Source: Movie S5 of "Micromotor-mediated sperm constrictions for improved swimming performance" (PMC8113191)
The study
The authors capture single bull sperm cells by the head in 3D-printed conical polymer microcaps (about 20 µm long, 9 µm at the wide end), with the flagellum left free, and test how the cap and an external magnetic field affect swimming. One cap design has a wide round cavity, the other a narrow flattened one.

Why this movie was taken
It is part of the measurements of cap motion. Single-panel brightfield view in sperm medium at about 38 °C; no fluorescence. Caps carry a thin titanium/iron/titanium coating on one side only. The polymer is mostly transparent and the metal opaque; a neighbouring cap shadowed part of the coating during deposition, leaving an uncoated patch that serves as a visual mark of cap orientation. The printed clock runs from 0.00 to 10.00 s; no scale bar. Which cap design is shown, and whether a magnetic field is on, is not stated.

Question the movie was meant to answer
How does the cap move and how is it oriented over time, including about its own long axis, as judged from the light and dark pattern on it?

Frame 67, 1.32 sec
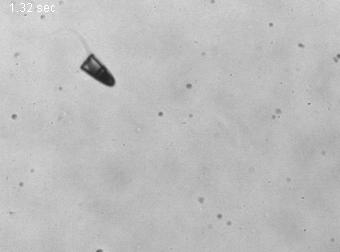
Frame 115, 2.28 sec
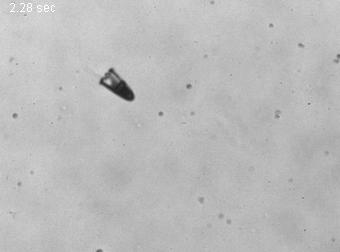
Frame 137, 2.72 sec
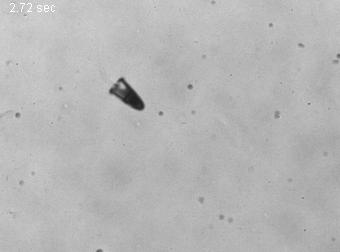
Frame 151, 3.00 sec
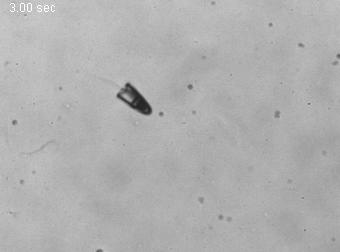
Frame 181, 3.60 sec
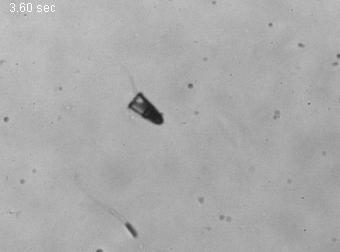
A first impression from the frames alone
Cap slows at the same roll stage in each of three turns, while the roll itself continues. Seen: slow stretches near 1.3, 4.5 and 7.5 s, about one 3 s cap turn apart, each as the bright strip opens toward the same flank. The opposite half-turn stage shows no comparable stall. The window pattern keeps evolving through the slow stretches and the tail keeps beating. Inference: something fixed to the cap and lacking half-turn symmetry (one-sided coat, tilt, off-axis head, rim shape) changes its drag or height once per turn. Forward motion and roll would then be partly decoupled. Three events are few, and a mild dip at 9.3-9.5 s does not fit the same phase.

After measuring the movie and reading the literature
Sperm-driven cap slows once per roll
One bull sperm pushing a tiny 3D-printed cap slowed at nearly the same stage of three successive cap turns while its tail kept beating, but the deepest of the three stalls happened while the cap was sliding over a stuck speck, and two weaker slowdowns fell about 0.4 of a turn away.

What could not be tested comes first: there is no height measurement, no post-free cap and no record longer than ten seconds, so the cause is open, and everything below concerns one cap.

A bull sperm pushes a conical cap at about 28 px/s while the cap turns slowly about its long axis. An unrolled kymograph shows the uncoated patch crossing front and back with a period of 3.04 s, in line with the free-rotation design.

The slowdowns are real. Centroid and tip tracking agree, fixed specks stay put and no frames repeat. In 3 of 3 turns the deepest minimum, 13.7, 3.0 and 10.3 px/s, falls at 0.41-0.51 of the turn. Shuffling the turns gives p about 0.009. Both the count and the test are post hoc.

A confound was missed by the first reader. A stuck dark speck lies in the path; the tip meets it at 3.28 s and the cap slides over it until 5.3 s, so the deepest stall has the speck under the rear of the cap. With that interval removed, a blind scan of speed still peaks at 3.06 s, and the earlier and later parts match at 0.77 without shifting, equalled by 2% of shifts. The speck deepens one event but does not make the pattern.

Three measurements go against the simple claim. Weaker dips at 3.28 and 9.40 s fall about 0.4 turn away, the first a speck contact, while other passages of that stage show none. In the 4.58 s stall roll slows to less than half its usual rate, so roll runs on nearly unchanged in only 2 of 3. The tail keeps beating, with yaw at 8.4-9.0 Hz, but a faster yaw line is weaker in all three stalls. A second free-rotation cap, in Movie S1, slowed clearly once and only faintly a turn later.

The likeliest cause, inferred only, is that a cap with posts at its rim touches or nearly touches the glass once per turn. Asymmetric propulsion, a recurrent change in beat, or chance remain possible.

The paper uses this movie to show cap rolling; the figures and passages read, including the yaw figure, do not relate speed to roll phase. Fig. S2 shows speed dips in another cap. Orientation-linked progression and transient attachment are known in free sperm. Seven searches of open papers found no roll-gated stalling of a sperm cap. It is a plausible device quirk, worth a longer recording, not an established effect.

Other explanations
1. Coincidence of irregular slowdowns (specks, sticky spots, beat irregularity) with the roll: about 0.22. For: three events, only two free of the large speck; S1 FRC repeats weakly; irregular field-off dips in Fig. S2. Against: p about 0.009 and a speck-free period scan that peaks at the roll period.
2. Cap asymmetry (tilted axis, off-axis head, one-sided coat) changing propulsion or drag without wall contact: about 0.15. For: once per turn. Against (inference): a 10 nm iron film barely changes shape or weight, and bulk drag on a level, near-axisymmetric cap should not cut speed by 50-90%.
3. A change in beat or head-cap coupling that recurs with the roll: about 0.10. For: the 22.7 Hz yaw line is 0.91, 0.66 and 0.67 deg in the stalls against median 1.16. Against: the 8.7 Hz line keeps its frequency and amplitude. Not excluded.
4. Projection of a helical path, or tracking or stage artefact: about 0.03. Smoothed ellipse length stays within about 40.5-41.7 px, smoothed heading within about 33-45 deg, and specks are fixed.

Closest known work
PMC8113191 (source, opened): same system, roll frequency and time-resolved speed of a different cap; the two are not linked.
PMC4354980 (opened, passages; nearest of the others): free mouse sperm; progression alternates between non-progressive and progressive parts with head orientation, and transient attachment leaves beat frequency about unchanged. Same: orientation-linked progression, halting with continued beating. Differs: free cells, timescale of the beat, no cap. Left as new: the link between cap roll phase and loss of advance, in one cap.
PMC8387022 (opened, passages): bovine sperm rolling near walls stays progressive; no once-per-roll stall in the passages read.
PMC11809349 (opened, one passage): simulated rolling sperm without boundaries.
PMC4667638 (abstract only): bull and human sperm within a micrometre of glass; bull sperm slower there; no roll gating or cap.
PMC6356978 (abstract only): model of a rotating swimmer near a solid surface.

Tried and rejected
Stage drift, repeated frames, centroid bias from the changing window, and out-of-plane projection: none explains the dips. Loss of beating: rejected for the main yaw line only. Speck as the sole cause: rejected, since the roll-locked pattern survives with that interval removed and only faint specks lie near stalls 1 and 3 (the same measure does find the large speck). Half-turn reading (two dips per turn): weak, since only one speck-free dip supports it and folding at 1.52 s explains 0.10 of variance against 0.65 at 3.04 s. S2 for roll phase: cap too small. A first profile comparison returned no value and was redone. A phase-randomised surrogate was started but not used.

